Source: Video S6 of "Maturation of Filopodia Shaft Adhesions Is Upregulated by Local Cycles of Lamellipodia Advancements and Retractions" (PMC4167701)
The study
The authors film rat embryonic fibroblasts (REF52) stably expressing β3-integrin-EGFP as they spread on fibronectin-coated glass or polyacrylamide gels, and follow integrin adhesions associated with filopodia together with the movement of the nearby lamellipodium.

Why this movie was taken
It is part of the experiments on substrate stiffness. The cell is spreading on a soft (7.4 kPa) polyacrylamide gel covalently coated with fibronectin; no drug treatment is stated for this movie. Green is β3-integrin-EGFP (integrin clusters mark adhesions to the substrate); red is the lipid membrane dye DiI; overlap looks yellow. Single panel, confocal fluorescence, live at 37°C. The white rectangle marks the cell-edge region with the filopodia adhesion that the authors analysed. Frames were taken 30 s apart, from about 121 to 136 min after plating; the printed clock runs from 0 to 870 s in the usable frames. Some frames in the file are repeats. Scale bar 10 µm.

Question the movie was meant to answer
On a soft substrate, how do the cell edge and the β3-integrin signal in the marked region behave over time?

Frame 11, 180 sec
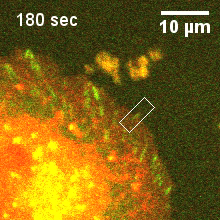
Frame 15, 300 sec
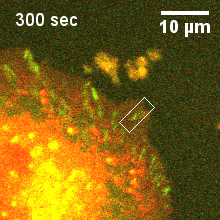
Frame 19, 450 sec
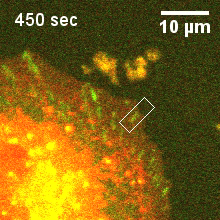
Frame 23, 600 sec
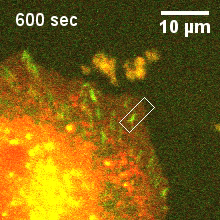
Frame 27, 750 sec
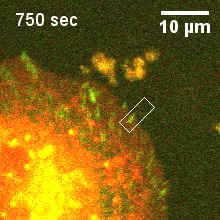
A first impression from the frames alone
One lasting adhesion outlives two full advances and losses of its lamellipodium, and each retraction stops close to the streak. Seen: a distinct streak is present by 180 s. The lobe extends 2-3 µm past it by 270-300 s and partly withdraws by 390 s. It extends again by 600 s, collapses by about 2 µm within 30 s, and the edge then rests near the streak's outer end to 870 s. Established: integrin-actin coupling resists retrograde flow. Inference: the adhesion acts more as a backstop, setting how far retraction goes, than as a ratchet that secures each gain. The two maxima lie roughly 300-330 s apart, but two cycles cannot establish a period. The edge might also stop there because protrusion and inward flow happen to balance.

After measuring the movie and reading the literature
Cell edge twice falls back near lasting adhesion
In one cell on a soft gel, the thin margin twice pushed more than 2 µm past a lasting adhesion and twice fell back, stopping about 1 µm in front of it each time, but tests along the margin do not show that the adhesion itself sets the stopping place.

First the result against the claim. If the adhesion is a backstop, the edge should be held out at the streak more than at other positions, and chiefly while it retracts. At the first retraction the streak is not special: 57% of neighbouring positions stand out as much. In Video S3, on glass, the edge stands out at the adhesion by only 0.17 µm at minima but by 0.4-0.5 µm at protrusion maxima, so it bulges there throughout the cycle, and correcting for green bleed-through weakens the effect. Cause cannot be tested from these files.

What is seen is sound. After removing repeated frames and correcting 1.3 µm of drift, the margin at the streak moves from 1.3-1.5 µm to 3.4-3.6 µm, back to 2.3 µm, out again to 3.6 µm by 600 s, then loses 2.1 µm in one interval and rests at 1.0-1.7 µm. Three thresholds agree. The streak brightens from 180 s and persists, its tip sliding inward, so 2 of 2 retractions stop 0.5-1.4 µm in front of it. This is one adhesion in one cell.

Some evidence favours a local stop. After the second collapse the edge stands out at 2 of 2 adhesions: the marked one and one formed in the lobe at about 450 s. In S3, 12 of 14 distinct minima end within 1 µm of the tip, 1 of 14 just inside it, and the edge is rarely behind the tip row at the streak (2% of frames), although equally low values (6%) occur at one position 3 µm away. Against it, the lobe is 5-8 µm wide and retracts as a unit, and the final rest position equals the position before the lobe. The simplest account is fallback to the general lamellum boundary, to which the adhesion belongs. A ruffle leaving the focal plane could explain the speed of the last collapse.

'Backstop rather than ratchet' is not supported. The side adhesion keeps about 2 µm of gain and the marked one keeps none; one example of each settles nothing. Two maxima give no period.

The paper shows this sequence in Fig. 4D-c and follows the adhesion in Fig. S3. It reports restored cycles and pausing at adhesion tips, but in the text read does not measure where retractions stop. The nearest earlier result opened is PMC2535565, where adhesions set a festooned lamellipodium/lamellum boundary and the sheet regrows from it. What remains new is a gap measurement for two retractions on a soft gel.

Verdict: observation confirmed; a mechanical backstop is about 25% likely; ordinary cycling is the better account.

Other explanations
(a) Adhesion as a local mechanical backstop: about 25%. For: post-collapse contour in this movie (2 of 2 adhesions). Against: retraction 1, and S3 prominence being greater at protrusion maxima.
(b) Protrusion/inward-flow balance with no adhesion role: about 15%. For: retraction 1 stops about 1 µm short of the tip, with no local effect; final rest (1.0-1.7 µm) equals the pre-lobe position (1.3-1.5 µm). Not separable from the main reading without actin flow.
(c) Ruffle lifting out of the confocal plane rather than retraction, as the mode of the 600-630 s loss (a separate question from a and b): about 20%. For: loss within one frame and slight brightening behind the edge; the paper describes ruffling on soft gel. Not excludable.
(d) Drift, splice, threshold: excluded for the edge sequence by registration, duplicate check and three thresholds. Bleed-through is limited, since channels were taken sequentially (Methods), but red is about 150 at the streak against 130 beside it, and subtracting it weakens the S3 effect.
(e) Ratchet: consistent with the side adhesion (1 of 1) and not with the marked one.

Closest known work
PMC4167701 (source, opened): same movie, same cycles and tip pausing; does not measure the inner limit of retraction.
PMC2535565 (Alexandrova 2008, opened by passages): nearest in mechanism. In spreading cells new adhesions slow actin flow and set a festooned lamellipodium/lamellum boundary with apexes at adhesions; one sequence shows ruffling, withdrawal and regrowth of the lamellipodium after a new adhesion. Differs: actin flow and paxillin, not the free edge at a lasting β3-integrin streak on soft gel. What is left as new: only the measured tip-to-edge gap for two retractions at one soft-gel adhesion.
PMC2684528 (opened by passages): protrusions with weak nascent adhesions retract within minutes, and peripheral adhesions are suggested to resist shrinkage; other cells, knockdown.
PMC2910478 (opened by passages): B16F1 lamellipodium edge retracts toward the base of persisting filopodia; no retraction limit at an integrin adhesion in the passages read.
PMC3086868, PMC5705165: abstracts only; adhesion strength and protrusion/contraction balance.

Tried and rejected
Backstop specificity: tested by comparing the streak with all other edge positions; no effect at retraction 1, a modest one after retraction 2, none specific to retraction in S3. This lowered my earlier view, which rested on the deepest-retraction contours alone. My earlier count of 21 S3 minima included plateau ties; 14 are distinct, one slightly inside the tip (-0.08 µm), and two stay 1-2 µm out during a long advance. A first S3 analysis used wrong rows and was discarded. S1: edge within 0.31 µm of the tip by the file scale, but equally still (sd about 0.1 µm) everywhere, so uninformative. S5: no integrin channel. The 300-330 s interval is not a period (two maxima). Positions along an edge are correlated, so the percentages are ranks, not P values.

